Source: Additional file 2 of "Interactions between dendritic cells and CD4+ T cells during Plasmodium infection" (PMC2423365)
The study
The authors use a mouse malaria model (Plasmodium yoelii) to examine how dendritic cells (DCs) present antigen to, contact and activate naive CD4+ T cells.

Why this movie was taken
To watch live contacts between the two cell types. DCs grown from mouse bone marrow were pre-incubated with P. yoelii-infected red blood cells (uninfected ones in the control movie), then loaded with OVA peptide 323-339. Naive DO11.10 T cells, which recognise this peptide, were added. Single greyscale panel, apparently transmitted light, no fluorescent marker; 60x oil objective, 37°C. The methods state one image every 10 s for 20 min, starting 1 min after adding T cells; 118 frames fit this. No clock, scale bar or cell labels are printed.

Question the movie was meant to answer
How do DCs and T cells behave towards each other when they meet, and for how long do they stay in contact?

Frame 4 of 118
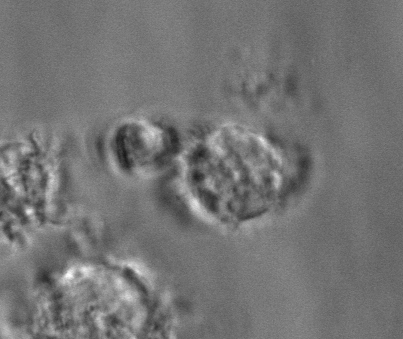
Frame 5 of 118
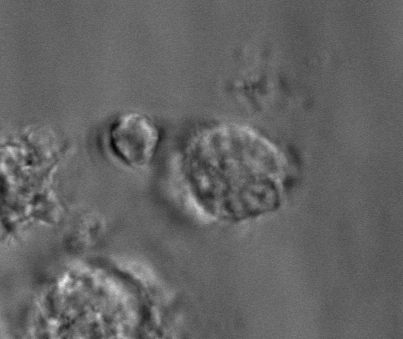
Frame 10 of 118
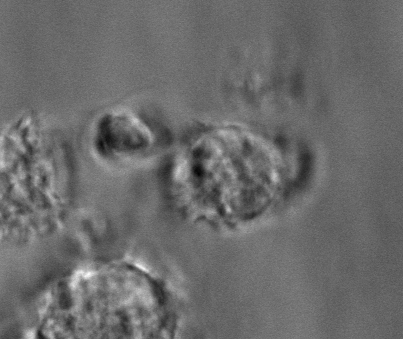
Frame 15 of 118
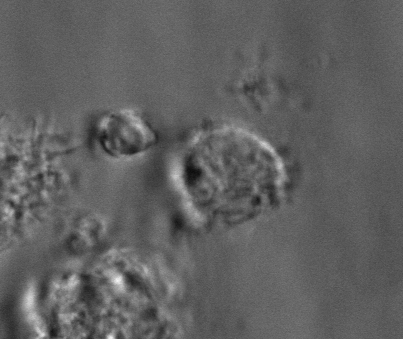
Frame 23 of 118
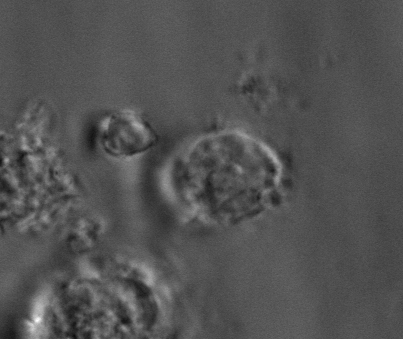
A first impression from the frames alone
Cell moves away while its tip stays back, then arrests in a teardrop for about 18 min: possible membrane tether. Frames: between frames 4 and 10 the cell body shifts away from the central DC by about a quarter of its width, and its outline becomes a teardrop whose DC-facing tip barely moves. It then hardly travels or changes taper until frame 118. Established: motile T cells on a permissive surface usually change shape within a minute, and a synapsing T cell flattens; this cell does neither. Inference: a body moving off while the tip stays put, followed by arrest, is what a thin out-of-plane tether to the DC or substrate would produce. Polarisation without traction, or a fixed or dying cell, would look similar. A tether would mean a long contact that the visible brief touches miss.

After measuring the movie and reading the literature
Probable T cell shifts, sticks and stays still
In one movie, one small cell beside a dendritic cell shifts away in the second minute and then sits for about 18 minutes as motionless, inside and out, as debris on the glass, which fits passive sticking better than a hidden strand, though neither cause was tested directly.

What cannot be tested comes first. This is one unlabelled cell in one movie, so its viability, its adhesion to the glass and any membrane crossing the gap are all inferred.

A small cell, probably a naive CD4 T cell, lies beside a large dendritic cell (DC). Figure 3B shows the same field and places it in the infected-erythrocyte condition, with contact marked only at time zero.

The first reader saw the body move off while the tip stayed put, followed by a long arrest. The move and arrest are real. Between frames 4 and 9 the cell shifts by about a quarter of its width. It then holds its place relative to debris within about 0.4 pixels.

The fixed tip is not confirmed. The DC-facing edge retreats half to two thirds as far as the rear, and frames 2 to 6 show no lasting point there. A rolling movement is one possibility: frames 5 and 7 match best after a turn of 30 to 40 degrees in all six settings. But frames 5 and 6 prefer a small turn the other way, so rolling and reshaping cannot be told apart.

The clearest result is how still the cell becomes. Its interior changes no more than the debris in 8 of 8 time windows, while the living DC changes greatly. Two resting control cells, measured the same way, change more, although they also drift and roll. A cruder analysis had shown some overlap with them, and the cell was still changing in frames 1 to 9.

The DC moves by up to about 20 pixels, partly across a focus change, without the small cell following; frame-to-frame movements are uncorrelated. A weak slow correlation exists (r 0.44) and looks like shared drift. DC folds reach towards the tip around frames 43 to 47, where touch cannot be resolved. No strand appears in the averaged gap. A drawn-in strand of 8 grey levels is recovered, but a wandering one of 4 is missed, so a faint tether remains possible.

The best account is a non-motile cell, perhaps dying, stuck passively (about 65%). A tether to the DC is about 6%. The paper shows the separated cell but does not discuss its arrest, and tether formation as cells part is an established idea. One modest caution remains: the illustrative infected movie may show a cell unfit for normal contact. The paper's conjugate counts in Figure 4 come from other assays and do not depend on it.

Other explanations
1. Membrane tether to the DC (about 6%). For: close apposition in frames 1-4; the point faces the DC; the DC-facing edge moves less than the rear; faint DC membrane folds reach towards the tip in about frames 43-47, where touch cannot be resolved. Against: the edge does retreat; the cell does not follow the DC; no strand in the registered average of frames 45-106. Positive control: a strand drawn in at 8 grey levels is found, even wandering (ridge score 3.5-5.4 against 1.5 with none); at 4 it is found only if fixed (2.5), not if wandering (1.5); at 2 it is missed. A faint, slack or out-of-plane strand is therefore not excluded. A substrate-anchored cell would also hide tether pull.

2. Anchor from the tip to the substrate (about 12%). For: locked to the glass. Against: rear and interior are locked too, so nothing singles out the tip.

3. Living polarised cell without traction (about 12%). For: pointed shape; early shape change. Against: no leading-edge activity, interior like debris.

4. Antigen stop signal after the touch (about 5%). For: arrest follows contact. Against: no flattening or lasting engagement; calcium not measured.

5. Focus artefact: affects taper and rims, but does not explain the shift within frames 5-9.

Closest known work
Nearest opened: PMC2423365, the source. Same: this movie, the brief contact, and the separated cell in Figure 3B. Left as new: only the measurement that this one cell stays locked to the glass with an unchanging interior; no new mechanism.

PMC9314668 (opened, passages): review saying nanotubes can form when cells in contact move apart while joined by a thin membrane. Same: the proposed tether mechanism. Differs: no strand is seen here.
PMC4855688 (opened, keyword passages; abstract): in vitro T-DC contact timing with a 500 s threshold. Same: assay type. Differs: no frozen post-contact cell in the passages returned.
PMC5404712 (opened, no match for tether or detach): DC actin and synapse stability.
PMC5775504 and PMC6682365 (not opened, abstracts): T cell synapse/kinapse modes; unstable TCR-dependent arrests on DCs.
Non-specific sticking of lymphocytes to glass is general knowledge; my search found no direct paper.

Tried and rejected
A firm claim of a 40-50 degree tumble was dropped to 'suggested': consecutive frames disagree in direction. Texture-energy segmentation included diffraction halo and was not used for numbers. The radial contour misses the thin tip in some frames (for example 8, 15, 38), so its farthest-point angles were discarded. The dark-rim tip/rear profile jumps with focus. Debris tracking failed in frames 4, 10, 12-14 and near 109, which were excluded from drift-corrected statistics. The first control-cell follow went out of bounds; it was redone and then repeated with sub-pixel matching on both movies, because the integer-pixel values partly overlapped between movies.

